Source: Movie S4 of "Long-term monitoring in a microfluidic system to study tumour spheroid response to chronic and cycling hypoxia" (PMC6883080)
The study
The authors grow MCF-7 human breast tumour cells into spheroids inside hydrogel beads, trap them in a microfluidic chip that sets the oxygen level, and image them by microscopy under different oxygen conditions, with or without an anticancer drug.

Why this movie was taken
It belongs to a 72 h drug treatment compared under three gas conditions (0%, 20% and cycling oxygen, all with 5% CO2). This is a representative spheroid at constant 0% oxygen (chronic severe hypoxia), perfused with 10 µM doxorubicin. Red is the drug's own fluorescence, which is quenched when it intercalates DNA; no other label is described. Single panel: one two-photon slice about 50 µm deep in the spheroid. Top right: oxygen level (%). Bottom right: acquisition time, apparently h:min:s, from 01:21:16 to 71:51:47. Frames are roughly 30-40 min apart, less regular over the first 24 h or so. No scale bar.

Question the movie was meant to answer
Does doxorubicin fluorescence in the spheroid change during treatment at 0% oxygen, when and where, and what do the spheroid and its cells do meanwhile?

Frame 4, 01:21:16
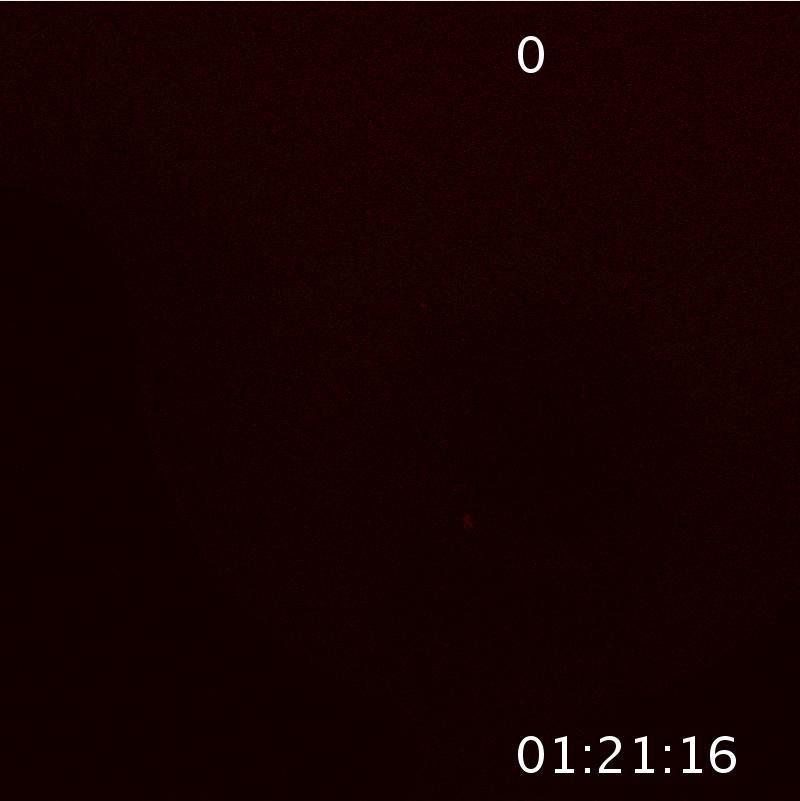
The subject is a spheroid of MCF-7 breast tumour cells, grown inside a hydrogel bead and held in a microfluidic trap perfused with 10 µM doxorubicin at 0% oxygen. Doxorubicin is a small, weakly basic molecule that diffuses through hydrogel, enters cells across their membranes and intercalates nuclear DNA, where it poisons topoisomerase II. DNA quenches most of its fluorescence, so brightness understates nuclear drug; even so, doxorubicin in MCF-7 monolayers is seen mainly in nuclei (PMC3645747), and drug-sensitive lines fluoresce about three times more in nucleus than in cytoplasm (PMC1968747). In other spheroids, avid binding by outer cells keeps the drug in the outer layers (PMC2394330). Oxygen lack does not blunt its toxicity in every cell line (PMC3707755). The experiment asks how uptake unfolds over three days without oxygen.

The drug reaches the trap between 00:55, when almost no fluorescence is visible, and 01:21, but little signal yet comes from the cells. Weak, diffuse fluorescence fills the space around the spheroid, while the spheroid is a darker rounded mass. That fits early exclusion, though light loss 50 µm deep could contribute. One bright speck, with a few fainter ones, near the spheroid's margin may be a damaged cell or debris that has concentrated drug. Individual cells and nuclei cannot yet be resolved, so viability cannot be judged.

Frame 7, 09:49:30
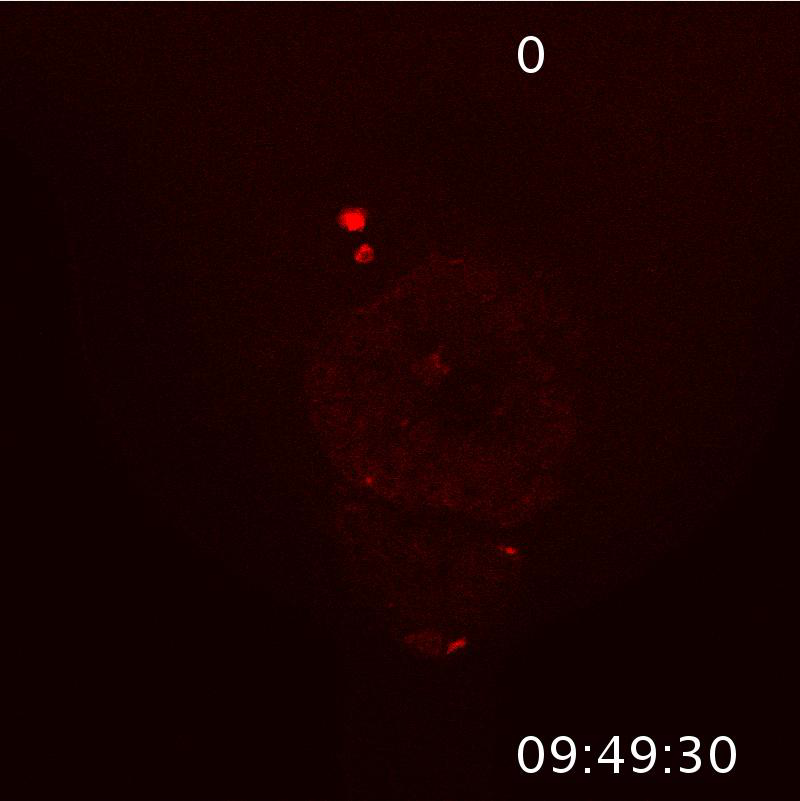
The tumour cells have now taken up doxorubicin, reversing the early contrast: the spheroid was still darker than its surroundings at 01:46, but by 09:14 its cells outshine the medium. That turnover fell in a gap of more than seven hours, so its rate is unknown. It supports delayed uptake over light loss as the main cause of the early darkness, although the field and probably the focal plane also shifted.

Signal is patchy and stronger in the outer cell layers, with a dimmer off-centre interior, as expected if outer cells bind drug before it diffuses inward. The fine mottling is too faint to tell nuclei from cytoplasm. A bright internal cluster and two rounded bodies outside may be dying cells with leaky membranes, but nothing here tests viability. The bodies' sharp brightening since 09:14 could be refocusing. A second, dimmer cell mass lies across a narrow cleft, toward the trap's outlet; whether it is a lobe or a separate spheroid is unclear.

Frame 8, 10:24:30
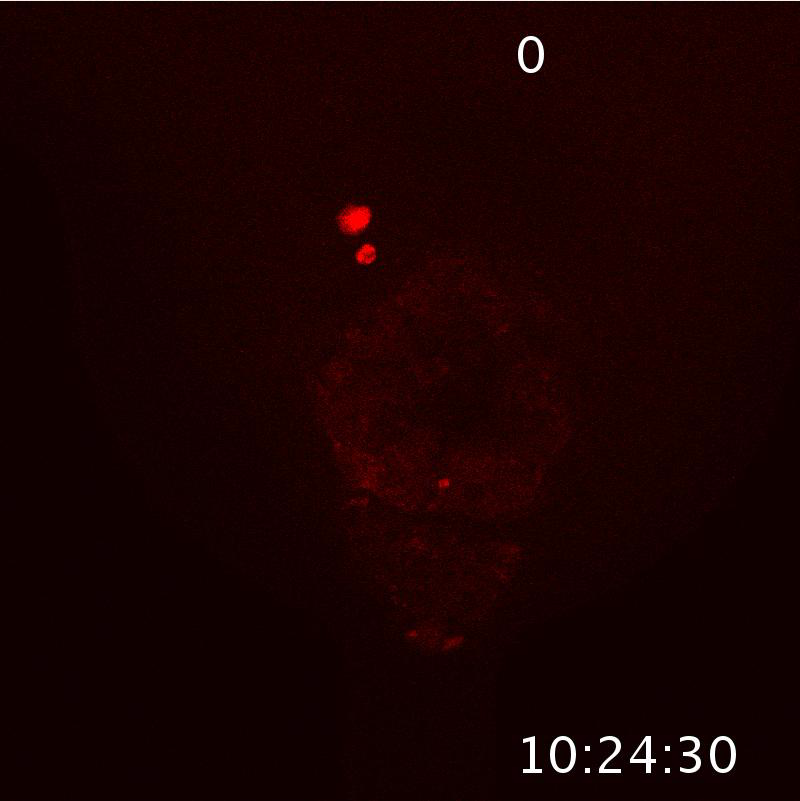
The spheroid's drug distribution has not clearly advanced in these 35 minutes: doxorubicin still favours the outer cell layers, most strongly beside the cleft, and the off-centre interior stays dim. A gradient that holds over this interval suggests that drug reaches the inner cells slowly, probably because outer cells keep binding it, although light loss at depth or quenching on DNA could also darken the interior.

The internal cluster has faded to a faint patch, the bright speck on the second mass's edge has dimmed, and a new speck has appeared in the main spheroid near the cleft. Such scattered, opposite changes fit a small shift in focal plane better than cells losing or gaining drug, so they do not by themselves show cell death. The two outlying bodies hold position, as if gel-bound, and remain intensely loaded. The smaller has a bright rim around a darker centre, possibly a single cell with a quenched nucleus.

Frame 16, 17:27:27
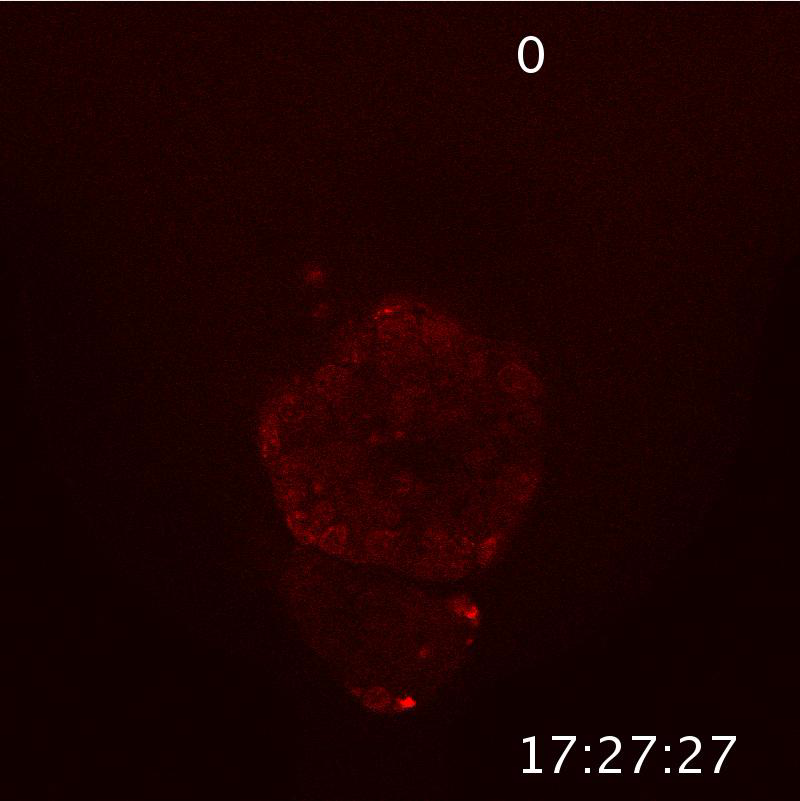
The main spheroid's cells now carry more visible doxorubicin, and the signal has spread inward. The largest step falls in a gap of about three and a half hours ending at 14:27, when the spheroid, second mass and outlying bodies also shifted together, so refocusing may contribute. From then to 17:27 the tissue only drifts slightly, yet the rim's signal above background grows by about a quarter and single cells around the margin stand out as rings with darker centres. This suggests continuing uptake. The rings could be drug outlining nuclei, or cytoplasm around quenched nuclei; at this resolution they cannot be told apart, and slow focal drift could sharpen them too.

The interior still lags but no longer forms one broad dark zone, as expected if drug passes inward while outer cells fill.

The outlying bodies keep their spacing but fade steadily, through defocus or loss of drug. The second mass stays dim apart from two intense edge spots, possibly damaged cells. Its sharp, persistent cleft shows no sign of fusion. The main spheroid remains cohesive, with no clear shedding of cells.

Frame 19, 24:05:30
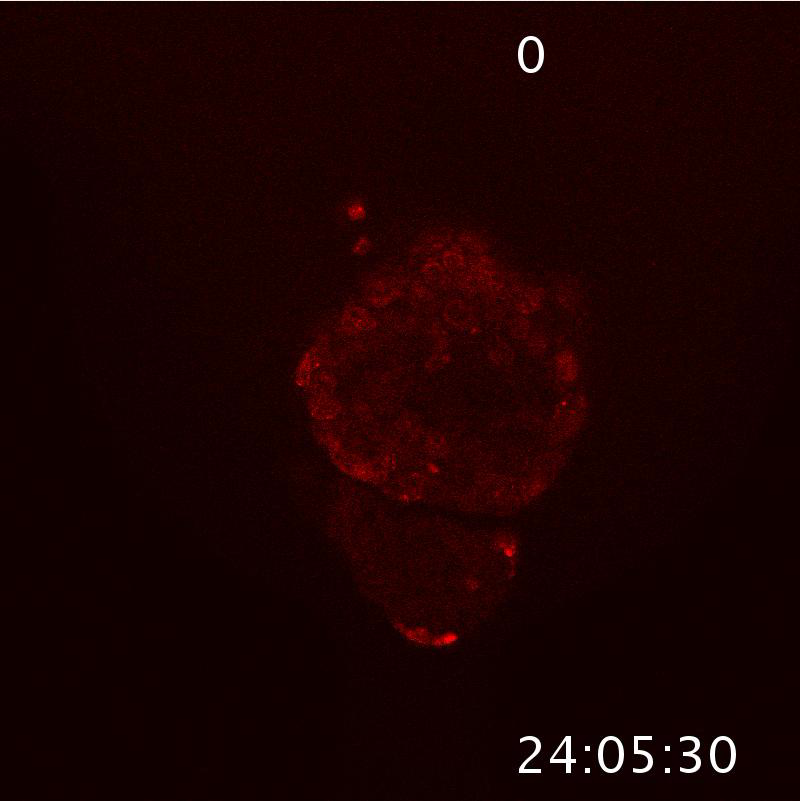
The main spheroid's outer cells hold more visible doxorubicin after a day, while its off-centre interior still lags: at 24:05 a band of brighter cells, many ringed around darker centres, surrounds a broad dim zone. The surrounding medium is no brighter, so a general gain in signal does not explain this. Uptake probably continues in the outer layers, but the optical slice changed too. At 19:32 different cells came into view and the outlying bodies vanished, only to return faintly at 21:58 and brightly at 24:05. Their earlier fading was therefore mostly defocus, not drug loss, and the apparent inward filling by 17:27 may partly reflect a different slice.

One intense spot on the second mass adjoins a rounded, mottled cell at 19:32, so it probably includes drug-laden cells, whose viability remains unknown. Otherwise that mass stays dim. The main spheroid keeps roughly its size and compact outline, and the cleft persists, so the day's drug exposure has caused no visible breakup.

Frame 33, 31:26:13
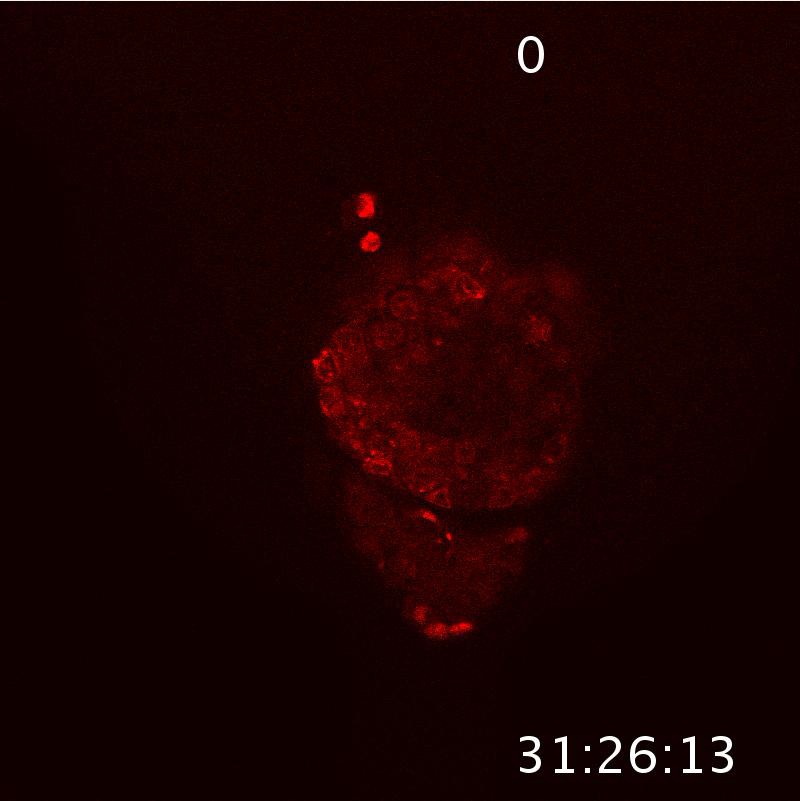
The main spheroid's outer cells are increasingly marked by concentrated doxorubicin within individual cells rather than by an even rise across the tissue. Along the flank nearest the outlying bodies and down to the cleft, several cells now show thin bright rims enclosing puncta and darker material. Paired rings in neighbouring margin cells enclose mottled interiors, which looks more like nuclei with drug at their periphery and in internal clumps than like cytoplasm wrapped around empty nuclei. Near the cleft, a bright patch at 25:12 resolves into a ring around a dark hollow by 27:48, then becomes less distinct by 31:26. It could be a nucleus, or a vacuolated, stressed cell, with the slice crossing different levels of it.

The interior remains dim, so the lag in visible drug persists past 31 hours. The opposite flank fades, and the second mass loses its side spot while spots appear beside the cleft from 28:51, so tilt or focal drift probably contributes. The outlying bodies regain most of their brightness by 25:12 and the rest by about 26:45, while the spheroid's rim changes little, which suggests refocusing. Neither mass breaks up, and the cleft stays open.

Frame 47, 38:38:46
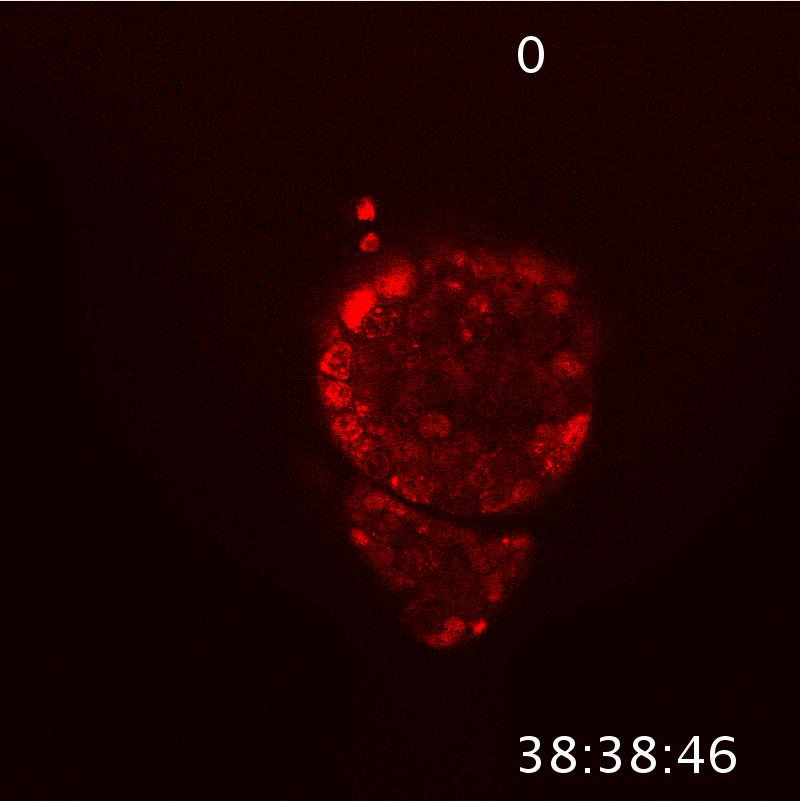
Peripheral tumour cells now show much more doxorubicin, but unevenly from cell to cell: the rim's signal above background nearly doubles over these seven hours. The change is modest until 34:00, strongest between 35:02 and 37:36, then nearly levels off. The medium stays as dim as before, so a general gain in signal is unlikely; the brighter outlying body is already close to the display's limit and cannot test this. Continued uptake or drug release from quenched sites on DNA could raise the signal, but different cells and a rounder outline also appear, so a shifted slice contributes.

Two neighbouring cells or small clusters on the flank nearest the outlying bodies look filled throughout, while cells beside them keep mottled interiors with dark patches. Filled cells may have saturated their DNA binding sites or lost membrane integrity, although defocus could also hide internal structure.

The opposite flank regains signal, supporting the earlier suspicion of tilt or drift. The second mass also brightens and shows more individual cells. The main spheroid's interior still lags despite scattered visible cells, and both masses remain cohesive across the open cleft.

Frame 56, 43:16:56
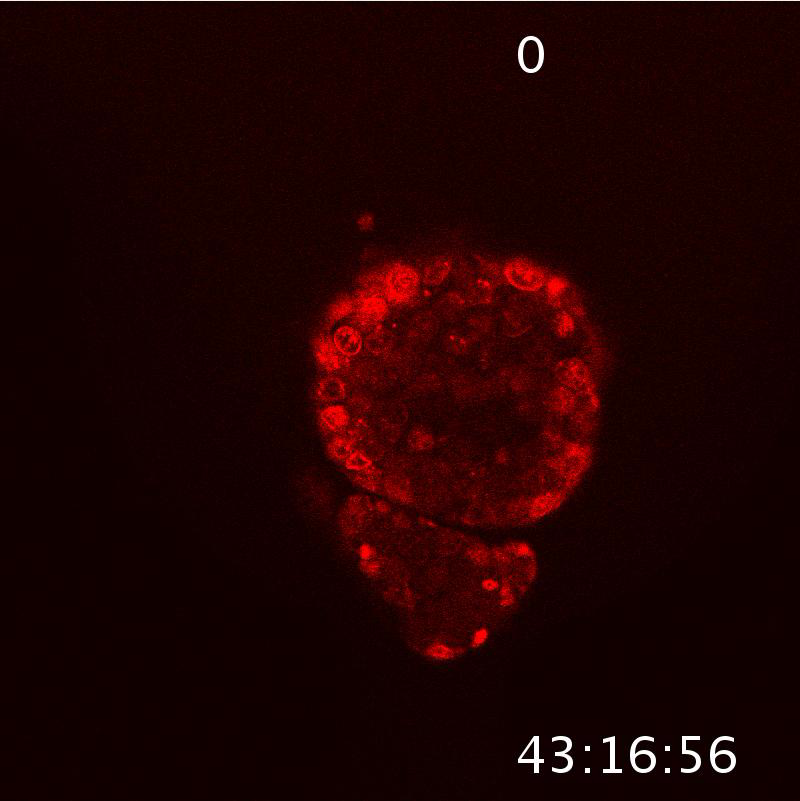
The outer tumour cells keep concentrating doxorubicin, and the loaded layer now runs more evenly around the main spheroid while its interior stays dim. The opposite flank fills in gradually, and cells facing away from the cleft sharpen into rings. Because the outlying bodies fade over the same hours and different cells enter view, a drifting slice accounts for part of this.

The cell that looked filled nearest the outlying bodies shows internal structure by 39:40, and its neighbour has concentric rings by 43:16, so defocus now explains their earlier appearance better than saturated DNA or leaky membranes. Just inside the rim, a cell sharp from 41:44 has a bright ring, a dark zone and bright material within. It may be a nucleus with quenched chromatin and unquenched drug at its envelope and nucleoli, or a vacuolated, dying cell.

In the second mass, a flank spot brightens by 39:40, then wanes as a small ring-shaped one appears opposite. Neither mass breaks up or clearly shrinks, so cell killing remains unproven.

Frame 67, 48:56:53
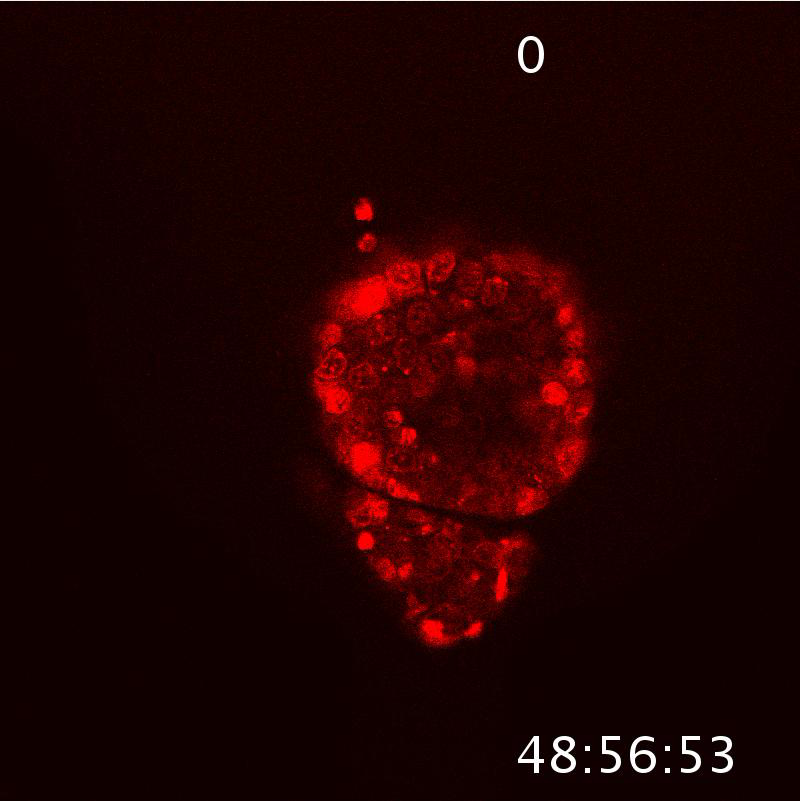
Visible doxorubicin now reaches beyond the rim of the main spheroid, but lopsidedly. Mottled cells become discernible several layers deep toward the flank nearest the outlying bodies, mainly from 46:53, while the interior on the opposite side stays dim. One rounded, evenly loaded cell or nucleus stands out at the edge of the dim core from 46:22, so drug can collect in single deep cells while their neighbours stay dark. Drug may be passing inward, or DNA sites there may be filling and leaving more drug unquenched. However, both outlying bodies brighten sharply by 48:56, so a shifted slice again contributes.

Many cells share the pattern of a thin ring with bright material inside. That favours nuclei outlined by unquenched drug over isolated vacuolated cells, although individual rings sharpen and blur within an hour or so. Two compact bright bodies inside the spheroid near the cleft, clear by 47:55, could be shrunken, dying cells.

The second mass gains several intensely loaded spots and, from 47:24, an elongated streak along one edge, perhaps a flattened or damaged cell. Both masses remain cohesive, and their slightly smaller sections do not establish shrinkage.

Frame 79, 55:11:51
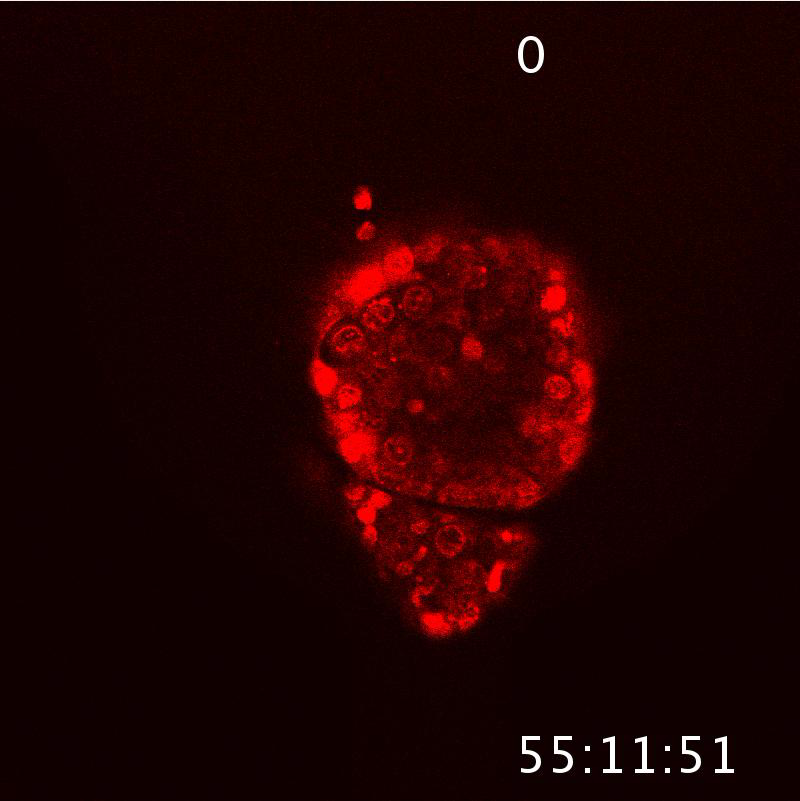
The outer tumour cells go on handling doxorubicin cell by cell, with no clear further advance into the dim interior. A cell at the flank margin looks intensely filled from 52:04 and stays so, and another on the opposite flank brightens gradually to 55:11. Drug build-up after membrane damage could do this; a new slice is less likely to explain the margin cell, since it keeps its shape and place for hours.

Beside the filled cell, a ring enclosing bright clumps sharpens by 53:07, and by 55:11 a dark crescent separates it from its surroundings. Together they look like one large rounded cell: the ring is probably its nucleus, with drug at the nuclear periphery and in internal clumps, and the crescent is drug-poor cytoplasm or a vacuole that the nucleus lies against. A gap left by cell shrinkage, or a cell engulfed by its neighbour, is possible but less simple. A similar ring in the second mass persists from 51:01, so such nuclei can stay in view for hours. The rounded loaded cell at the edge of the core also persists, which argues that the slice moves little.

One of the two compact bodies near the cleft is lost from view, and the other becomes smaller and dimmer; neither proves cell death. Both masses remain cohesive.

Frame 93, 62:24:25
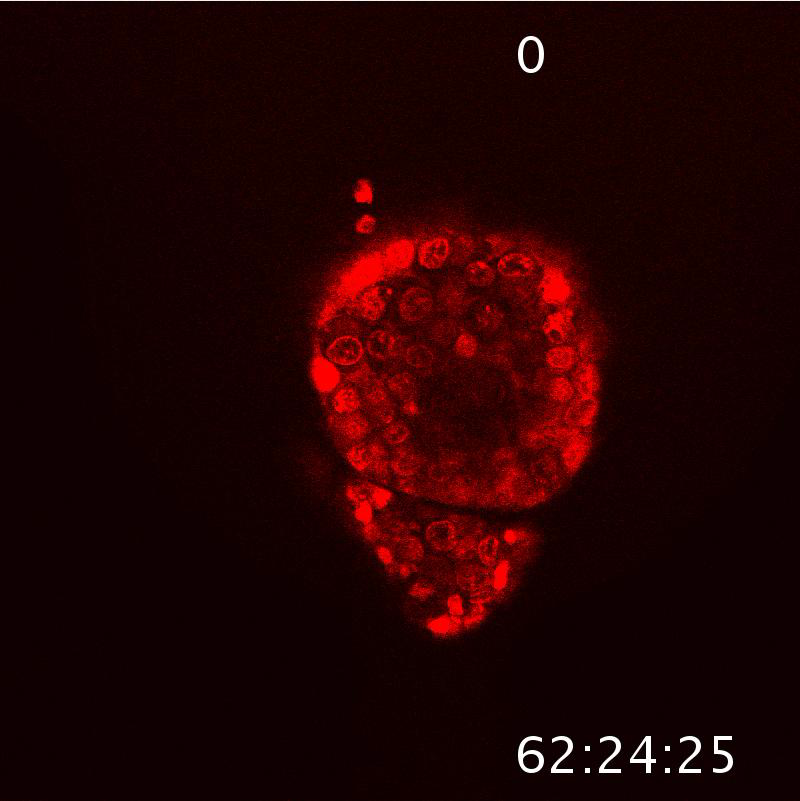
The main spheroid's visible doxorubicin now extends several cell layers inward around more of its circumference, leaving a smaller, still off-centre dim core. On the side facing away from the cleft, cells with thin rings and bright internal patches appear from 57:46 and multiply by 62:24. Such rings in many neighbouring cells further support drug outlining nuclei while DNA-bound drug stays quenched. Continued penetration, or filling of DNA sites, probably contributes. The outlying bodies barely change in brightness, and most landmarks stay put from frame to frame, so a large jump in the slice is unlikely even though single cells still enter and leave it.

The intensely filled margin cell persists throughout, perhaps reflecting lasting damage. Another near the cleft loses its filled look after 59:49, and mottled, ringed cells are seen there, so filling alone does not mark death. The large dim cell beside the margin cell also keeps its outline, but the nucleus inside it changes: it blurs by 58:48, then a sharp ring stands against the margin cell by 61:53, with dim cytoplasm or a vacuole filling the rest, lighter by 62:24. Because the neighbours hold still, the nucleus has probably shifted or turned within its cell, although a second nucleus coming into view is possible. Both masses remain cohesive.

